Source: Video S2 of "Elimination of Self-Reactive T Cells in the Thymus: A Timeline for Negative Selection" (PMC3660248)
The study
The authors follow mouse thymocytes in living thymic slices after giving them a peptide their T cell receptor recognises, to time the events of negative selection.

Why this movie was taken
It is a second version of a peptide-addition experiment, using purified CD4+CD8+ thymocytes overlaid on wild-type thymic slices and left 2 h to migrate in. F5 TCR transgenic thymocytes (SNARF, red; magenta tracks) recognise the added influenza NP peptide; OT I thymocytes (CFSE, green; cyan tracks) have an irrelevant receptor and are the specificity control. Only selected cells are tracked. Blue is labelled autofluorescence. The file opens with a title card, then a single 3D two-photon view. The run lasts 30 min; the Methods give one volume every 30 s. Peptide was added to the perfusion medium during the run; the exact time and dose are not stated for this movie, and peptide takes 2-3 min to reach the sample. Whether this is cortex or medulla is not stated. Scale bar 50 µm.

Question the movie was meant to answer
Does thymocyte movement change after the F5-specific peptide is added, and do F5 and OT I cells in the same volume behave alike or differently?

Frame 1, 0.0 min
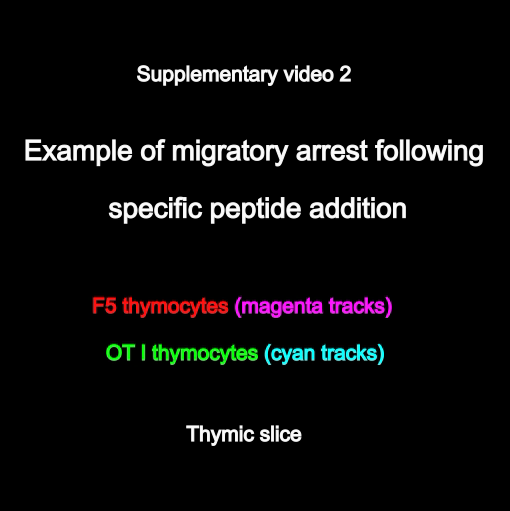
Double-positive (CD4+CD8+) thymocytes test their newly made T cell receptors by crawling through the thymic stroma and scanning peptide–MHC on epithelial and dendritic cells. Other work shows that weak recognition supports survival and positive selection. Strong recognition raises calcium, which can act as a stop signal, holding the thymocyte against the presenting cell and often leading to its death by negative selection.

Here two populations share one living slice of wild-type thymus. F5 thymocytes, labelled with SNARF, carry a receptor for influenza NP peptide on the class I molecule H-2Db. OT I thymocytes, labelled with CFSE, recognise an ovalbumin peptide on H-2Kb and should ignore NP. The slice's own cells must load the peptide arriving by perfusion and display it. A stop confined to F5 cells would therefore point to receptor recognition, whereas slowing of both would suggest a change in the tissue, the perfusion or a bystander signal.

This opening frame is a title card, so no thymocyte is visible and the system's starting state cannot be judged. After 2 h of migrating in, both populations are probably motile, but that baseline has yet to be seen. The card announces "migratory arrest", which is the authors' conclusion and still needs support from the tracks.

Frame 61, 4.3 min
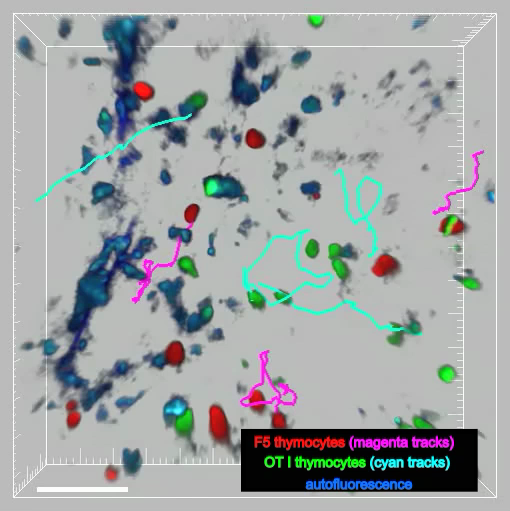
Both thymocyte populations have entered the slice and lie intermingled among its resident cells, so F5 and OT I cells can be compared in shared tissue. Several cells of each type are elongated or teardrop-shaped, the polarised form typical of crawling thymocytes, while others are rounder. Shape alone does not show that a cell is moving or arrested. The autofluorescent clusters and strands are probably macrophages and other stroma. Some thymocytes abut them, but depth overlap could mimic contact.

This is the first volume of the run, because the title card took up all the time before it. The tracks are already drawn, so they must include later movement. The OT I tracks are mostly long and open, one spanning about 100 µm, whereas the F5 tracks are shorter with tight, knotted stretches, as confinement would produce. They hint at F5-selective confinement but cannot time it, and with no earlier tissue view, arrest remains unshown.

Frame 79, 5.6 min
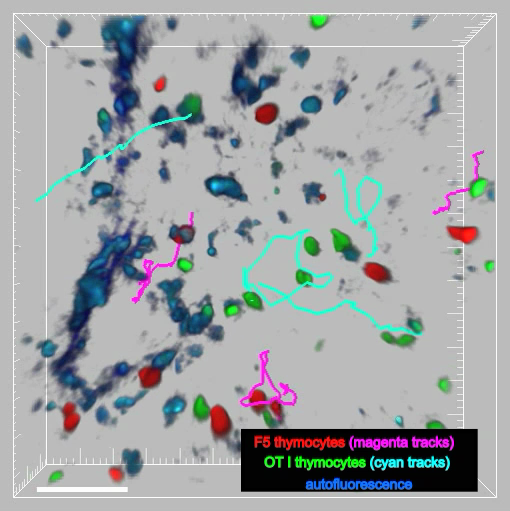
Both populations are crawling at similar speeds, so F5 thymocytes show no selective arrest yet, and this interval serves as the first motility baseline. The tracked F5 cell beside the stromal strand moves about 12-16 µm in 1.5 min, and two untracked F5 cells move about 15-19 µm. An OT I cell on the looping track covers about 16 µm, while another slides away from an F5 cell it overlapped. Others of both types barely move, so one pausing cell is not evidence of antigen recognition. Actin-driven scanning with brief contacts probably explains this mixture, and no peptide addition has been marked.

The F5 cell advances from the straight end of its path toward the knot still ahead, confirming that tracks show the whole run and placing its confinement later. This cell now overlaps an autofluorescent body, but that could be contact or passage at another depth.

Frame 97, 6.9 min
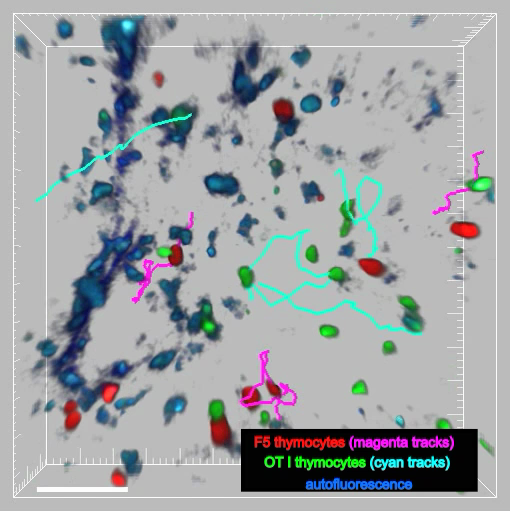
Thymocytes of both specificities are still crawling and scanning, so the F5 cells show no antigen-specific stop, and no peptide addition has been marked. The tracked F5 cell leaves the autofluorescent body it overlapped, advancing about 10-12 µm. That makes the overlap a brief contact or a pass at another depth, rather than a stable synapse. An OT I cell meets this F5 cell and slips alongside while both keep moving, so thymocyte-thymocyte contact alone does not hold either one.

The fastest F5 cell, near the stromal strand, travels about 24 µm, at least matching the roughly 13-18 µm of moving OT I cells. A long, narrow-waisted OT I shape appears near the loop of a track. It could be one cell squeezing through a gap, but two overlapping cells fit better, because its two lobes look like separate bodies. Several cells of both types hardly shift, consistent with ordinary pausing.

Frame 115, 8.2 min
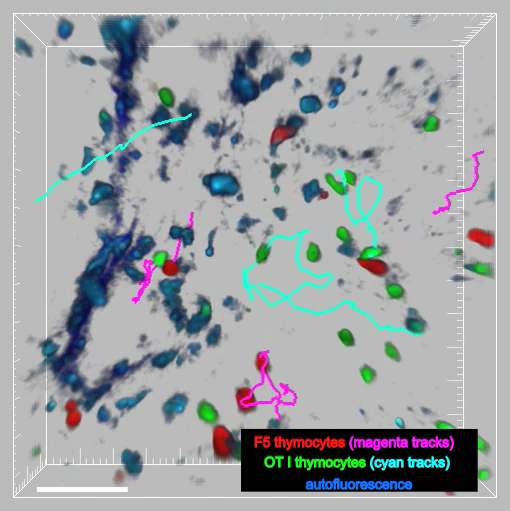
F5 thymocytes are not arrested as a population: motile and slow cells coexist in both specificities. One tracked F5 cell advances about 17 µm along its path, while its neighbour shifts only about 4 µm. An untracked F5 cell slides about 14 µm along an autofluorescent body and stretches, suggesting crawling over or behind stroma rather than a fixed synapse. OT I cells keep pace, one covering about 22 µm and another leaving a stromal body it overlapped.

The F5 cell near the strand rounds up and moves only about 7-8 µm. Its OT I companion slows beside it, the knot in its path lies ahead, and no peptide addition has been marked, so ordinary pausing or crowding explains this best. Some F5 cells fade from view, probably by leaving the imaged depth, and this is not evidence of death.

The narrow-waisted OT I shape parts into two distinct bodies, so it was probably two overlapping cells.

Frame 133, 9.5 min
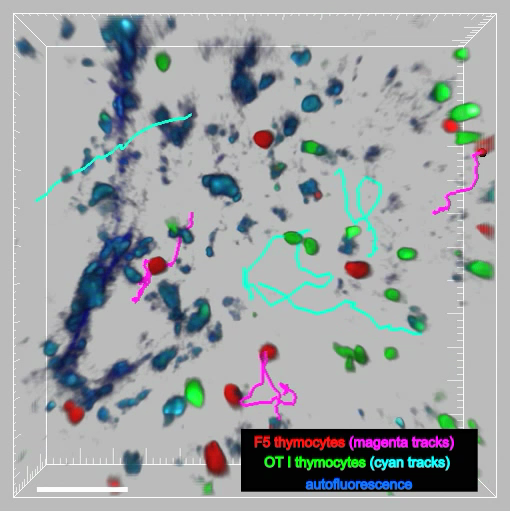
F5 thymocytes keep their usual pace while several OT I cells run faster, so any contrast here comes from brisk OT I cells rather than from F5 cells stopping. Most F5 cells move about 5-10 µm in 1.5 min, as they did before, and one pair at the tissue edge hardly shifts, whereas five OT I cells travel roughly 18-25 µm. Two OT I partners leave the F5 cells they abutted by about 18-19 µm each. Near the strand, that departure weakens shared crowding as the reason for slow movement, because the F5 cell still creeps only 7-8 µm to the edge of its future knot.

Two F5 cells also round up, one after separating from the autofluorescent body, so it was not held in a stable synapse there. Brief loss of polarity is part of ordinary stop-and-go scanning, and no peptide addition has been marked. Some OT I cells pause too, and the sample is small.

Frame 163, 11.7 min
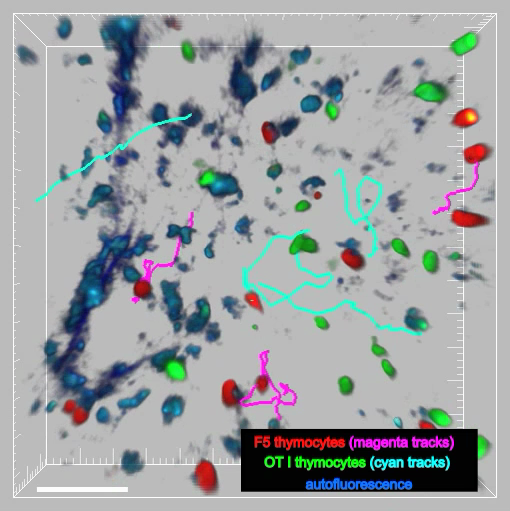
F5 thymocytes are pausing, turning and setting off again, the stop-and-go scanning expected without added antigen. The tracked F5 cell below the field's centre, nearly stationary at the tip of its path, tapers, reverses and crawls back about 17 µm, fastest at the end. Its earlier slowing was therefore a pause before a turn. Another F5 cell rises into the imaged depth and elongates as it moves.

The F5 cell near the strand behaves differently. It creeps about 15 µm over 2.5 min in short steps while staying rounded, and now sits deep in the knot of its path, with no stable partner evident. Two or three other F5 cells barely shift.

OT I cells are equally mixed: one travels about 23 µm and another 16 µm, while a pair lingers together before a third slides past. Since no peptide addition has been marked, the slow F5 cells are best read as pausing or locally confined by tissue structure.

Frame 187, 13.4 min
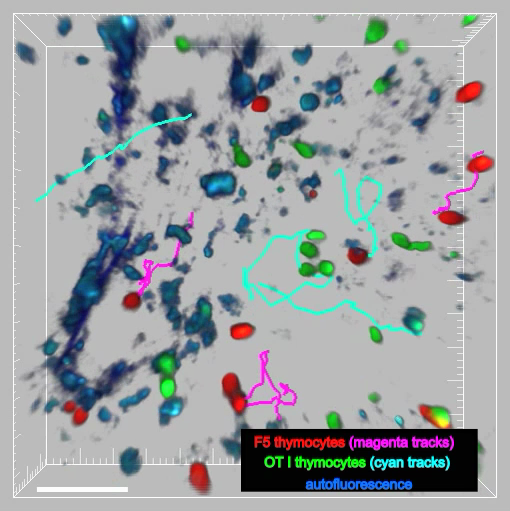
F5 thymocytes again divide into crawling and pausing cells, with no population-wide stop. Untracked F5 cells still travel about 14-18 µm in 2 min. The tracked cell below the field's centre goes equally far, mostly early on, then settles against an F5 neighbour. Its path continues beyond this point, so that contact probably does not hold it for good. The F5 cell near the strand creeps about 9 µm to the far tip of its path.

A rounded F5 cell right of centre shifts only 3-4 µm while abutting an autofluorescent body. With no peptide addition marked, this is probably a pause, perhaps during contact with self-peptide on stroma, and not an NP response.

The fastest OT I cells cover about 23-28 µm, so the tissue still supports rapid crawling. Four OT I cells also gather closely, one rising from depth, so clustering alone is not evidence of NP recognition.

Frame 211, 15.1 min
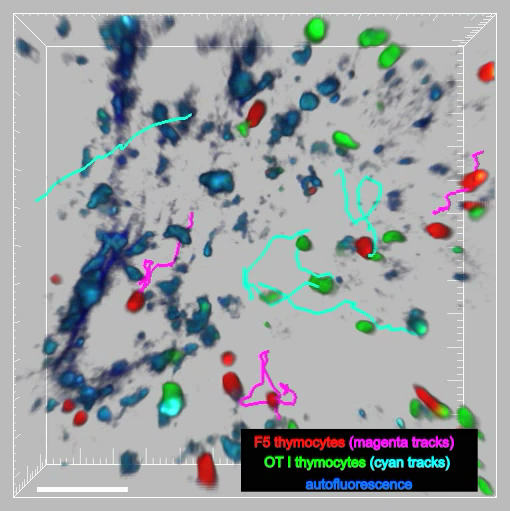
F5 thymocytes include some almost still and others still crawling, a spread that ordinary scanning can produce. The F5 cell near the strand shifts only about 2 µm and stays rounded at the tip of its path. It touches no obvious autofluorescent partner, though a non-fluorescent epithelial or dendritic cell could be beside it. The F5 cell right of centre creeps about 5-7 µm beside its autofluorescent body, so it is not fixed in a synapse there.

The tracked F5 cell below the field's centre pulls off its F5 neighbour and travels about 19 µm, while that neighbour shifts far less, so their contact did not hold it. Another F5 cell covers about 17 µm, and one near the top elongates again after lingering.

OT I cells also vary: one covers about 23 µm and another only 4-5 µm. Their cluster loosens, partly through depth changes. No peptide addition has been marked, so the slow F5 cells are most simply cells between bouts of crawling.

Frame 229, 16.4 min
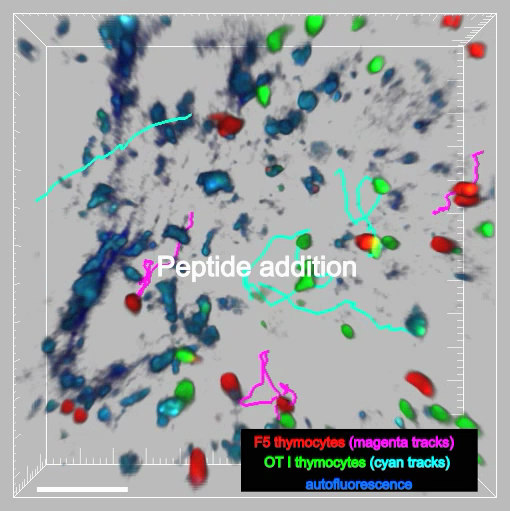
The movie now marks peptide addition, and because NP peptide needs 2-3 min to reach the slice, F5 thymocytes are probably still crawling without it. Responses should not be expected before about 18-19 min. The intervals so far are therefore the motility baseline.

That baseline is mixed in both populations. The F5 cell near the strand shifts only about 1-2 µm and the one right of centre about 3 µm, but an OT I cell on the looped central path is equally still. Near the top, an F5 cell moves about 16 µm while an OT I cell crosses it and leaves in the opposite direction, travelling about 22 µm. The fastest OT I cell covers roughly 30 µm. Rounded, paused F5 cells are thus not in themselves evidence of NP recognition; an antigen effect would require motile F5 cells to stop and stay stopped while OT I cells continue.

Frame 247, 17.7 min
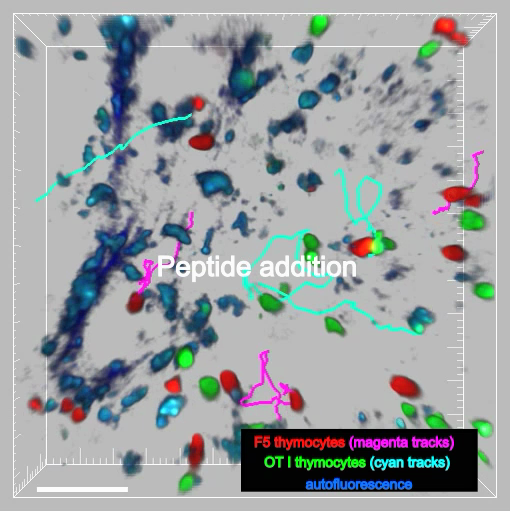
F5 thymocytes are still crawling and scanning, as expected in the first 1.5 min after the caption, before peptide should have reached the slice in effective amounts. Near the top, a large F5 cell travels about 17 µm while a smaller F5 body pulls away in another direction by about 12-14 µm. The elongated F5 shape there in the last frame was therefore probably two overlapping cells rather than one polarised cell. Near the stromal strand's base, another F5 cell slips out from an OT I cell and moves about 17 µm, while the OT I cell stays put.

OT I cells are similarly mixed: one covers about 22 µm, another about 14 µm, and one on the looped path only 4-5 µm. The F5 cells near the strand and right of centre shift just 1-3 µm, continuing pauses that began before addition, so they cannot test the response. The mobile F5 cells can.

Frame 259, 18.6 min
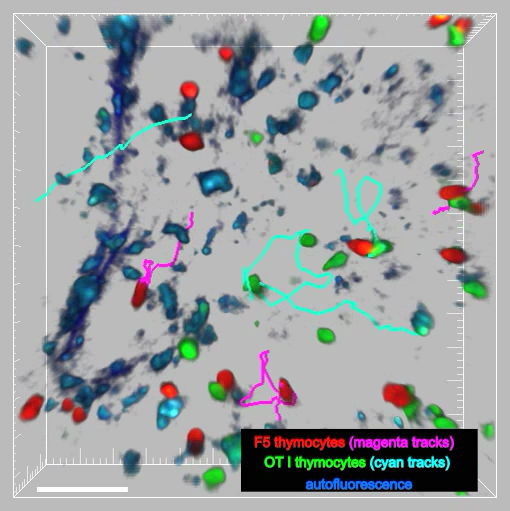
F5 thymocytes are still crawling as a population at the earliest moment peptide could act, but one of them comes to a halt. The large F5 cell near the top had been running at about 10 µm/min and now nearly stops, about 2.5 min after the caption. The smaller F5 cell beside it keeps its pace, covering about 9 µm in this 1 min interval. The F5 cell at the strand's base slows to about 4 µm, while the long-paused one beside the strand stretches and starts back along its path by about 5 µm. The tracked F5 cell below centre shifts about 8 µm.

OT I cells near the centre travel about 13 µm, and others near the margins about 15-16 µm, so the slice supports motility.

The first peptide-loaded stromal cells could be engaging one F5 receptor population unevenly. However, equal lulls occurred before addition, so a single halt cannot yet be separated from pausing.

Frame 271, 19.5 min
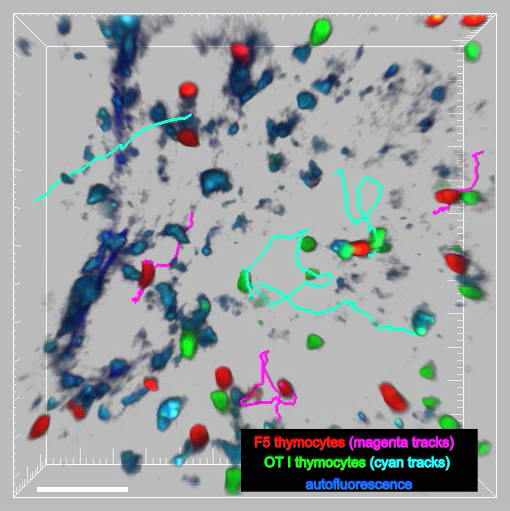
The early NP response is spreading but partial: a second test cell has stopped, while several F5 thymocytes keep crawling. About 3 min after the caption, the smaller F5 cell near the top, brisk until now, settles and shifts only about 1 µm, and the large one beside it stays within about 3 µm. The tracked F5 cell below centre slows to about 2 µm. Yet two F5 cells near the strand's base each cover about 11 µm in this 1 min interval, and another near the top moves about 8 µm onto an autofluorescent body.

The long-paused F5 cell beside the strand elongates and crawls about 12 µm back through the knot of its path. Its earlier immobility was therefore a reversible pause, and the knot partly records doubling back.

OT I cells move about 2-13 µm in the same minute, their usual pace, so F5 slowing is not a general loss of motility. One slides 8 µm up to the F5 cell right of centre, which stays put, so they touch or overlap in depth. Peptide has probably arrived, but presentation on stromal MHC could lag or be uneven. F5 cells need to stay stopped for longer before ordinary pausing can be excluded.

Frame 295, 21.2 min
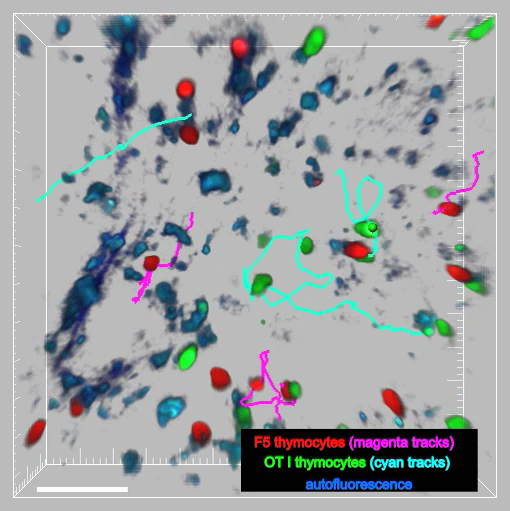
The first clear difference after peptide addition is emerging: most F5 thymocytes are now nearly still, while OT I thymocytes still crawl fast beside them. About ten F5 cells shift only 1-4 µm in 2 min, including the two test cells near the top and a third F5 cell there that stays against the autofluorescent body it reached earlier. Near the strand's base, one F5 cell runs on briefly and then stops, while another crawls against the stroma and fades from view, so its response cannot be followed. The tracked F5 cell below centre moves about 2 µm, whereas one OT I cell travels roughly 28 µm to touch or overlap it, and another covers about 25 µm beside the looped path while fading into depth. The slice therefore still supports motility, so general tissue or perfusion failure is an unlikely cause.

The timing, about 5.5 min after the caption, fits stromal cells now presenting NP and F5 receptors raising calcium, though neither is measured. Arrest is incomplete: the F5 cell near the strand creeps about 7 µm but rounds up, and the tracked one at the edge also moves 7 µm. Some OT I cells pause too, so persistence remains the test.

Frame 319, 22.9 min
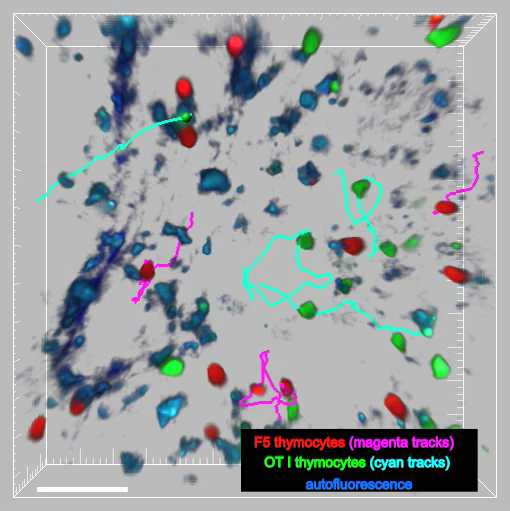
F5 thymocytes are now stopped almost as a population, while OT I thymocytes keep crawling through the same tissue, the pattern expected of recognition through the F5 receptor. About twelve F5 cells shift only 1-3 µm, including both test cells near the top. Two OT I cells pull away from F5 cells that stay put, by about 15 µm right of centre and 11 µm below centre, so crowding is not what holds the F5 cells. Another OT I cell covers about 29 µm, and one pausing on the looped path sets off again, covering 23 µm.

Single F5 cells paused about this long before addition, so the stronger evidence is that so many are still together. They stop at scattered sites, many without an obvious autofluorescent partner, which probably reflects NP loaded onto widely expressed H-2Db. The cell near the strand still creeps 5 µm back into its knot, and some OT I cells also rest. Calcium and death remain unmeasured.

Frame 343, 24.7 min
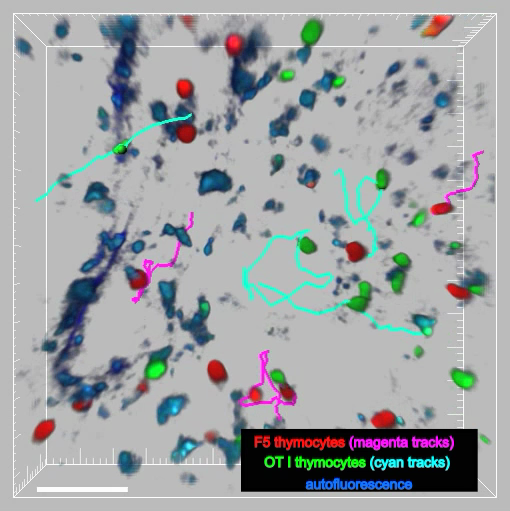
F5 thymocytes are holding their stop while OT I thymocytes speed past them, so the arrest is now persistent as well as specific. About ten F5 cells shift only 1-4 µm, and the two test cells near the top have stayed slow for about 7 min. An OT I cell leaves that F5 pair and runs roughly 40 µm along its path, mostly late in the interval. Another passes the stationary F5 cell below centre, moving about 20 µm, and one to the right covers about 32 µm.

The arrested state looks like lost displacement rather than rigid anchoring: the F5 cell near the strand still wanders 6-7 µm. The F5 cell right of centre stays slow as a gap opens beside its autofluorescent neighbour, which is therefore probably not what holds it. Sustained receptor signalling fits, but remains unmeasured. Arrest is not universal, since two F5 cells toward the edge, nearly still before, each creep about 10 µm, possibly having met too little NP.

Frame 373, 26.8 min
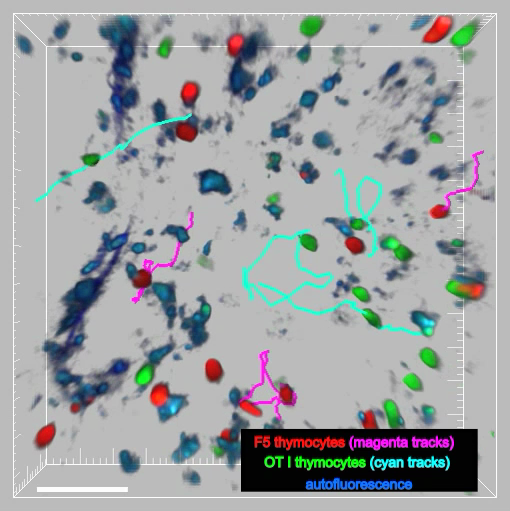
Most F5 thymocytes remain arrested about 12 min after peptide addition. The F5 cell near the strand, which wandered 6-7 µm in the last interval, now shifts only about 2 µm, and the tracked one at the edge also stays within about 2 µm. Eight or so others shift 1-4 µm, and the two test cells have been slow for more than 9 min.

The F5 cell right of centre stretches and rounds up again without leaving, so its cytoskeleton is still active. Sustained receptor signalling may be blocking productive crawling rather than shutting the cell down. No F5 cell visibly dies.

OT I cells still travel: the looped-path cell covers about 28 µm, passing near that arrested F5 cell, and others cover 17-22 µm. One central OT I cell barely moves, so pausing does not require NP. Arrest also remains incomplete. An untracked F5 cell at the edge creeps about 10 µm over 2.5 min while an OT I cell overlaps it, one below centre elongates and moves 8 µm, and another rises into view while shifting about 10 µm.

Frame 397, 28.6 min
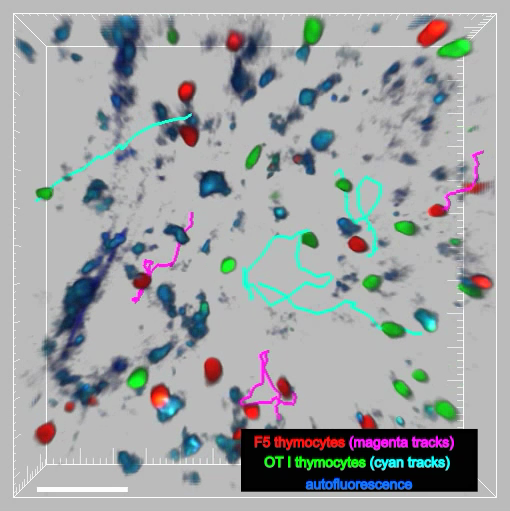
F5 thymocytes remain arrested about 14 min after peptide addition, and one straggler appears to have joined them. The F5 cell below centre that elongated and moved 8 µm last time now rounds up and shifts only 2-3 µm, although so short a stop could still be a pause. About a dozen others shift 0-4 µm, with the two test cells near the top now slow for about 11 min. Beside its stromal neighbour, the F5 cell right of centre stretches and rounds again without leaving, consistent with an active cytoskeleton but no productive crawling.

OT I thymocytes still crawl normally: one runs steadily for about 32 µm along the long open path, and the looped-path cell leaves that F5 neighbour by about 22 µm, mostly early. Another barely moves while changing shape.

The same tissue therefore supports movement in one population but not the other, pointing to NP recognition through the F5 receptor. Arrest remains incomplete, since an F5 cell at the edge moves about 6 µm as an OT I cell slides past. Calcium signalling and eventual deletion are probable from other work, but not shown here.

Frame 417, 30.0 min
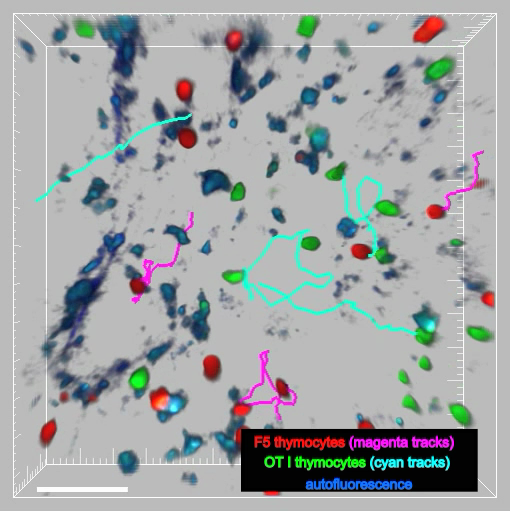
F5 thymocytes end the run still arrested, about 15 min after peptide addition, while OT I thymocytes keep crawling through the same tissue. Ten or so F5 cells shift only 0-4 µm, including the two test cells near the top, now slow for more than 12 min. An OT I cell crosses about 17 µm to the F5 cell right of centre, which creeps only 4 µm. Another advances about 18 µm at a steady pace to abut or overlap an autofluorescent body, and a third covers about 21 µm.

The response is still uneven: the F5 cell at the edge moves about 10 µm, and one below centre creeps about 5-6 µm. The central OT I cell rests, so the specificity lies in the population, not in every pause.

F5 receptor recognition of NP on stromal H-2Db is the best explanation, probably through sustained calcium signalling. No F5 death is visible, and cells leaving the imaged depth cannot be counted as deaths. The movie therefore supports early, antigen-specific loss of migration, not completed negative selection.

